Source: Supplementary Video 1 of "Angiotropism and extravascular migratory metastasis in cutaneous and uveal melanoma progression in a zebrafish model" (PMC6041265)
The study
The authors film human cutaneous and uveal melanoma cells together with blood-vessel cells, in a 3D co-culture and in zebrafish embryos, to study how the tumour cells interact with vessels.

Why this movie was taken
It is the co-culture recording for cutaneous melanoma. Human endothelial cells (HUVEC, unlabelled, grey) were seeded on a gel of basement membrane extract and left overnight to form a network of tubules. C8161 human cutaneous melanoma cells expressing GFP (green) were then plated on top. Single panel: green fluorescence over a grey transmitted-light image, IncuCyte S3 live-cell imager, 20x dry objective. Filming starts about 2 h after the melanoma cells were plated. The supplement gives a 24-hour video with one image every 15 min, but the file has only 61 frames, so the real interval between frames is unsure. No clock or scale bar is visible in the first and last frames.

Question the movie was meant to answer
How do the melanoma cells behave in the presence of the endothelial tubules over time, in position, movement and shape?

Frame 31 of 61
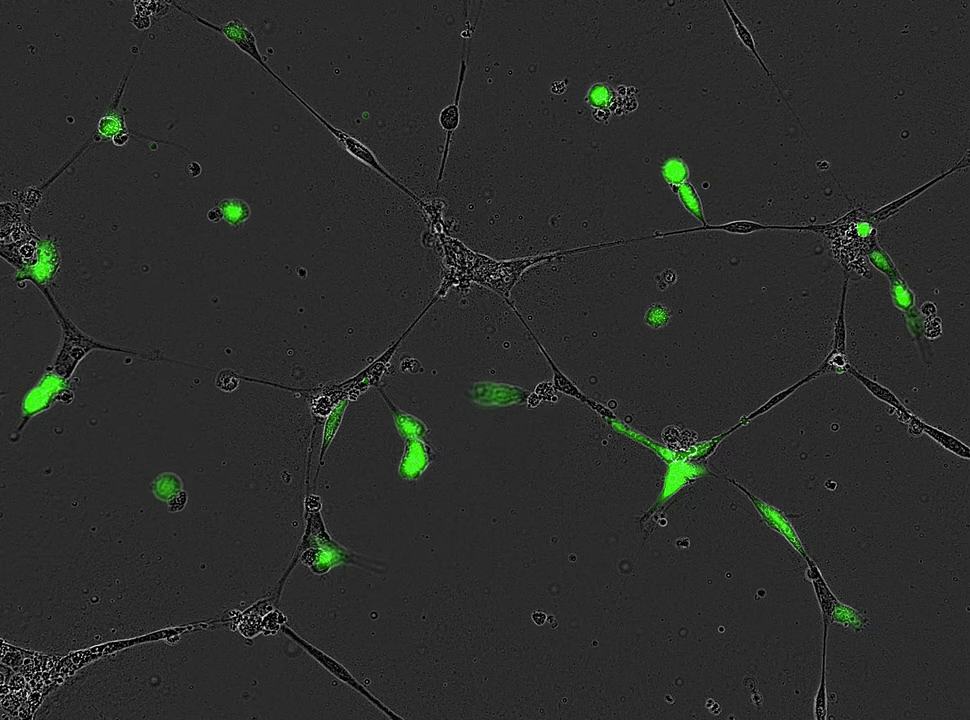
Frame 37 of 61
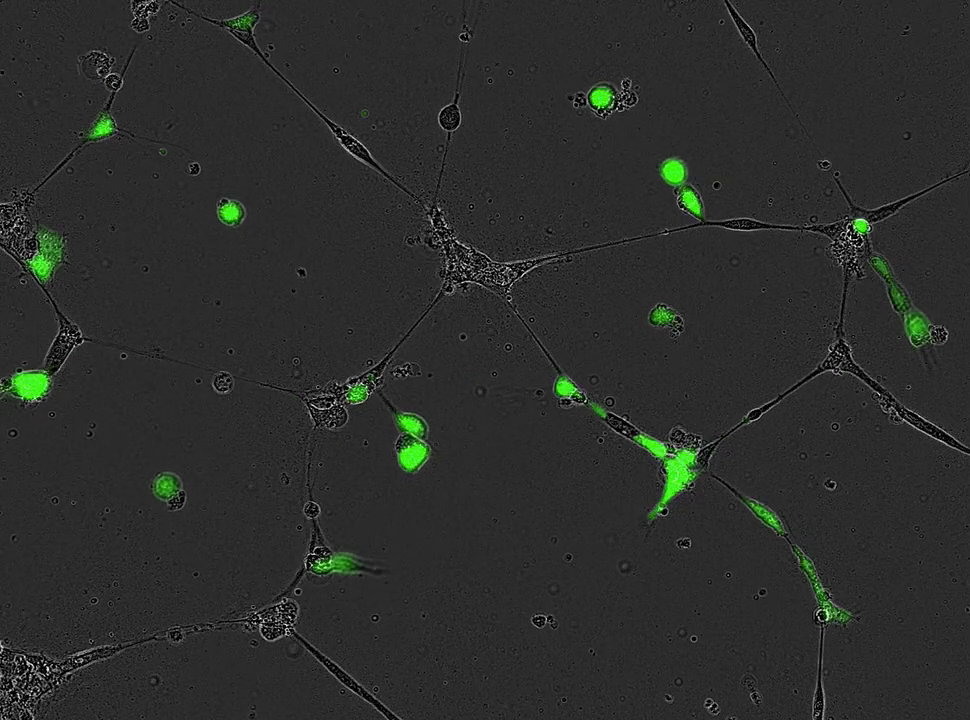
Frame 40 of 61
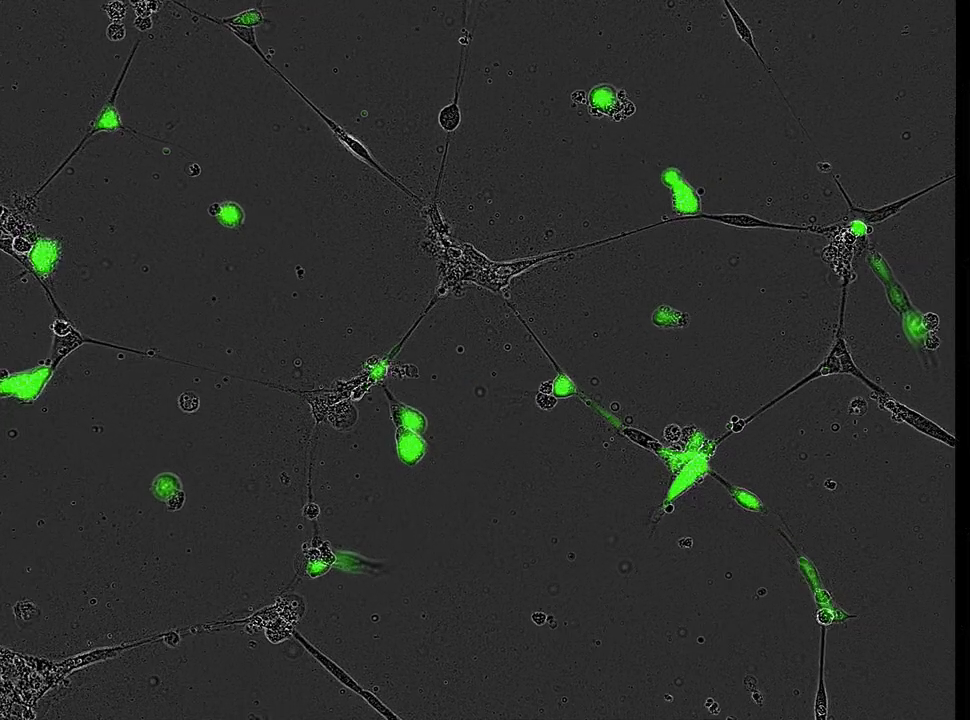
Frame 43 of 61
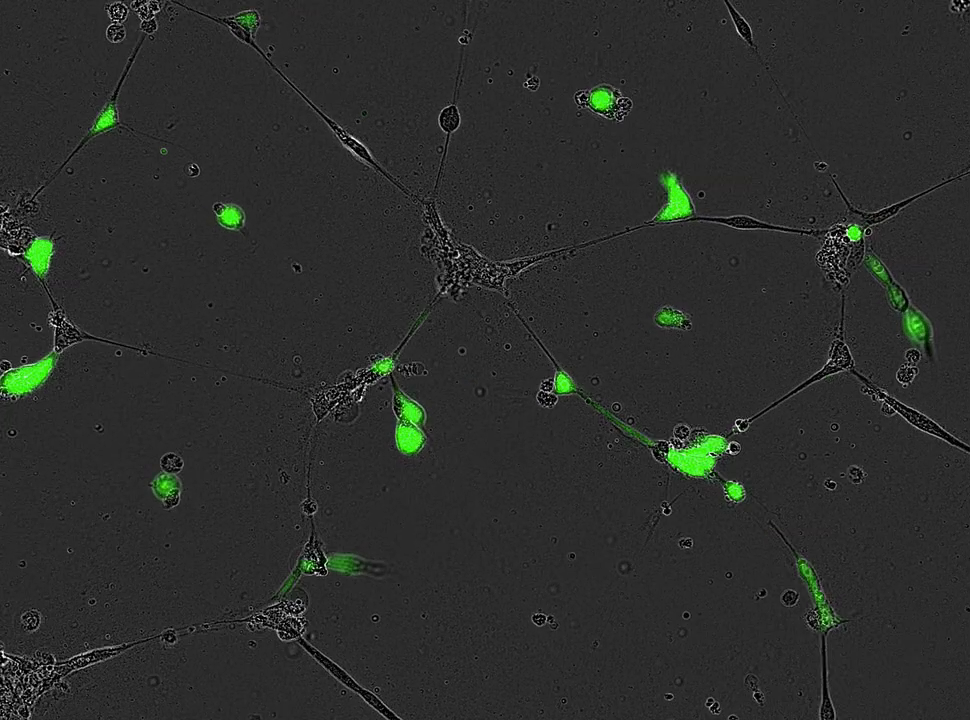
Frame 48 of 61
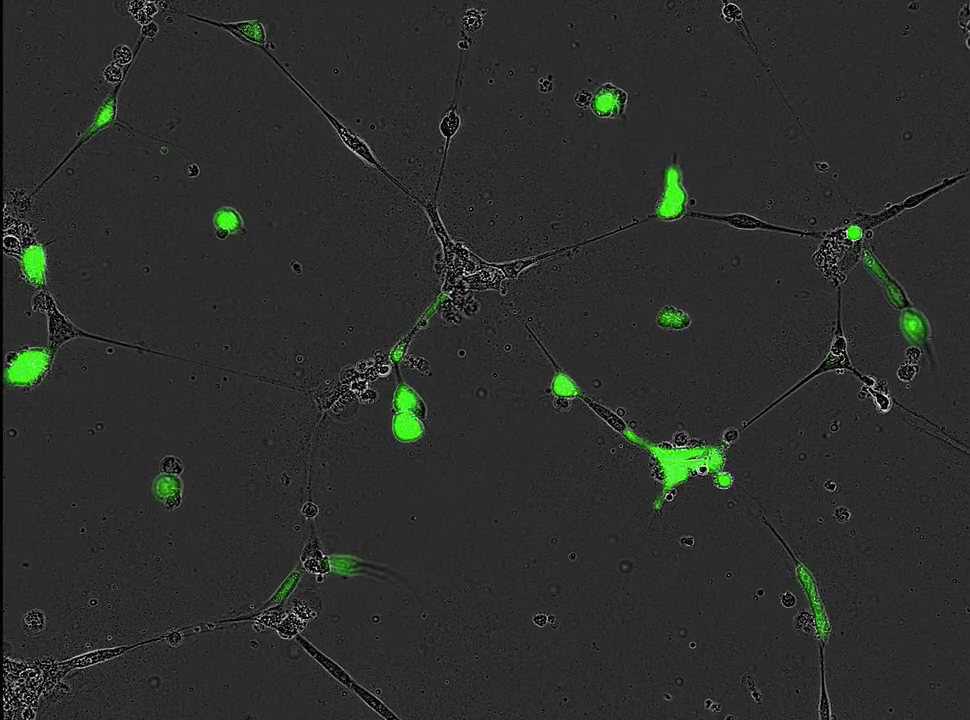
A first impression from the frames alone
Melanoma cells spread into the place of failing endothelium, with different timing at different nodes. Frames: at the lower central node the melanoma group stays below while endothelial cells bleb (28-30), then covers the node and sends arms along the cords (31). At the upper-left node a GFP cell takes the blebbed site. At the left-hand node two melanoma cells already flank the endothelial cell before it collapses (52) and then close over the site (54-61). Knowledge: HUVEC networks on basement membrane gel regress by themselves within about a day. Inference: melanoma cells may use freed matrix and tensed remnants as a vacant niche, or may help evict endothelium. The two timings may be two separate modes. The jump from 30 to 31 probably hides missing images, so the order at the lower node is only partly resolved.

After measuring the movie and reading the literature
Melanoma cells fill some sites of collapsed vessel cells
In one dish film, melanoma cells ended up holding five of the ten places where human blood-vessel cells in a network rounded up and blebbed, so some tumour cells scored as lying along vessels may stand where a vessel cell used to be; whether they favour such places, or cause the loss, is untested.

Two tests that this claim needs could not be run: whether melanoma enters failing sites more than matched intact ones, and how the endothelial web fares without melanoma. There is one field, no endothelial label, no death marker and no HUVEC-only film. Cause and preference are therefore untested.

What is seen is real. I scored ten places where endothelial cells rounded up and blebbed; five were held by melanoma at the end, one partly, and four were not held or never entered. All three places the first reader named are among the five. The clearest is the left-hand node: an endothelial cell stays spread until frame 51, collapses at 52, and two flanking melanoma cells close over it by 54-57; green cover goes from 0% at 48 to 34% at 52. This is the only complete sequence in consecutive frames. At the upper-left and lower central nodes the endothelial cells are blebbed at 30 and melanoma is in place at 31, but images are missing between: the change equals about five to ten ordinary steps, so the order there is not resolved.

The suggested two modes do not hold, since melanoma was touching or close beforehand at all three. Several findings limit the vacancy idea. Two cord cells collapsed and their places stayed empty, with melanoma 26 to over 60 pixels away. A bottom junction blebbed before melanoma came and was not kept. A right-hand node with flanking melanoma was not taken. The lower central node had blebbed at frames 8-15 and recovered without entry. At the cord node an endothelial cell refilled the gap before melanoma took it. Melanoma also settled on cords that looked intact. Against killing by contact, melanoma and a spread endothelial cell coexisted for about 30 recorded frames at the left node, and one nearby cord cell survived. I favour opportunistic filling of a thinning network, at about even odds.

Neither other co-culture film shows a clear case; the OMM 2.5 film has one suggestive arm, the OMM 2.3 film none.

The paper's Fig 1 uses this field, and two of its three enlarged 'angiotropic' cells stand at the upper-left and lower central nodes. No passage found mentions endothelial loss. Melanoma spreading along HUVEC networks is known (PMC4110033), and replacement of endothelium is known for trophoblast (PMC2882556). What is left as new is a small case: in this field, some apparent attachment may be occupation of a lost endothelial cell's place.

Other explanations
1. Ordinary migration to nodes and cords, coinciding with network regression (about 25%). For: 2 cords that look intact were also settled (16, 17); nodes attract cells. Against: at C occupation follows the same cell's collapse within a frame, and at B the melanoma cell takes the node's shape.
2. Melanoma evicts or kills endothelium (about 20%). For: melanoma touching or close before collapse at A, B, C; at C its edge advances at 50-51 as the EC narrows (10). Against: collapse without close melanoma at I, J, G and 14-35 px away at D; long coexistence at C; EC M survives; early overlap at A, B, D without loss.
3. Living endothelium hidden under saturated green (about 5%). For: no EC label; cannot be excluded at A and E. Against: at B the rounded EC is seen coming away (3, 21); at C only bleb remnants remain (10).
Splice artefact: rejected as the whole story, since C and the melanoma entry at D lie in continuous stretches; it does hide the order at A and B.

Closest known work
Nearest opened: PMC4110033 (by keyword): B16F1 melanoma spreads along HUVEC networks and changes shape near them. Same: melanoma guided by a HUVEC network. Left as new: melanoma occupying positions of individual collapsed endothelial cells; the passages read do not report that.
PMC2882556 (opened by keyword): trophoblast replaces spiral-artery endothelium, with death-ligand-induced endothelial apoptosis studied in vitro. Same kind of event; different invading cell.
PMC2362089 (abstract only): prostate cells start endothelial retraction in transit; not occupation of a node.
PMC3049560 (abstract only): melanoma disrupts endothelial barrier.
PMC4822155 (abstract only): melanoma outside brain vessels; no replacement in abstract.
Searches covered titles and abstracts only, so full-text precedents may have been missed.

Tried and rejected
First correlation script returned nothing (7); replaced (13). First ROI set misplaced for C-G and the controls (21); discarded and re-measured (29). Minimum distance is unreliable at E, L and N because small green specks count as cells. Fixed boxes do not follow moving nodes (B after 44, C after 52). Drift rejected. 'Two timing modes' rejected. Failing-versus-intact test not possible here: only one intact cell (M) had melanoma clearly close, events share one field, and site scoring was by eye and not blind.

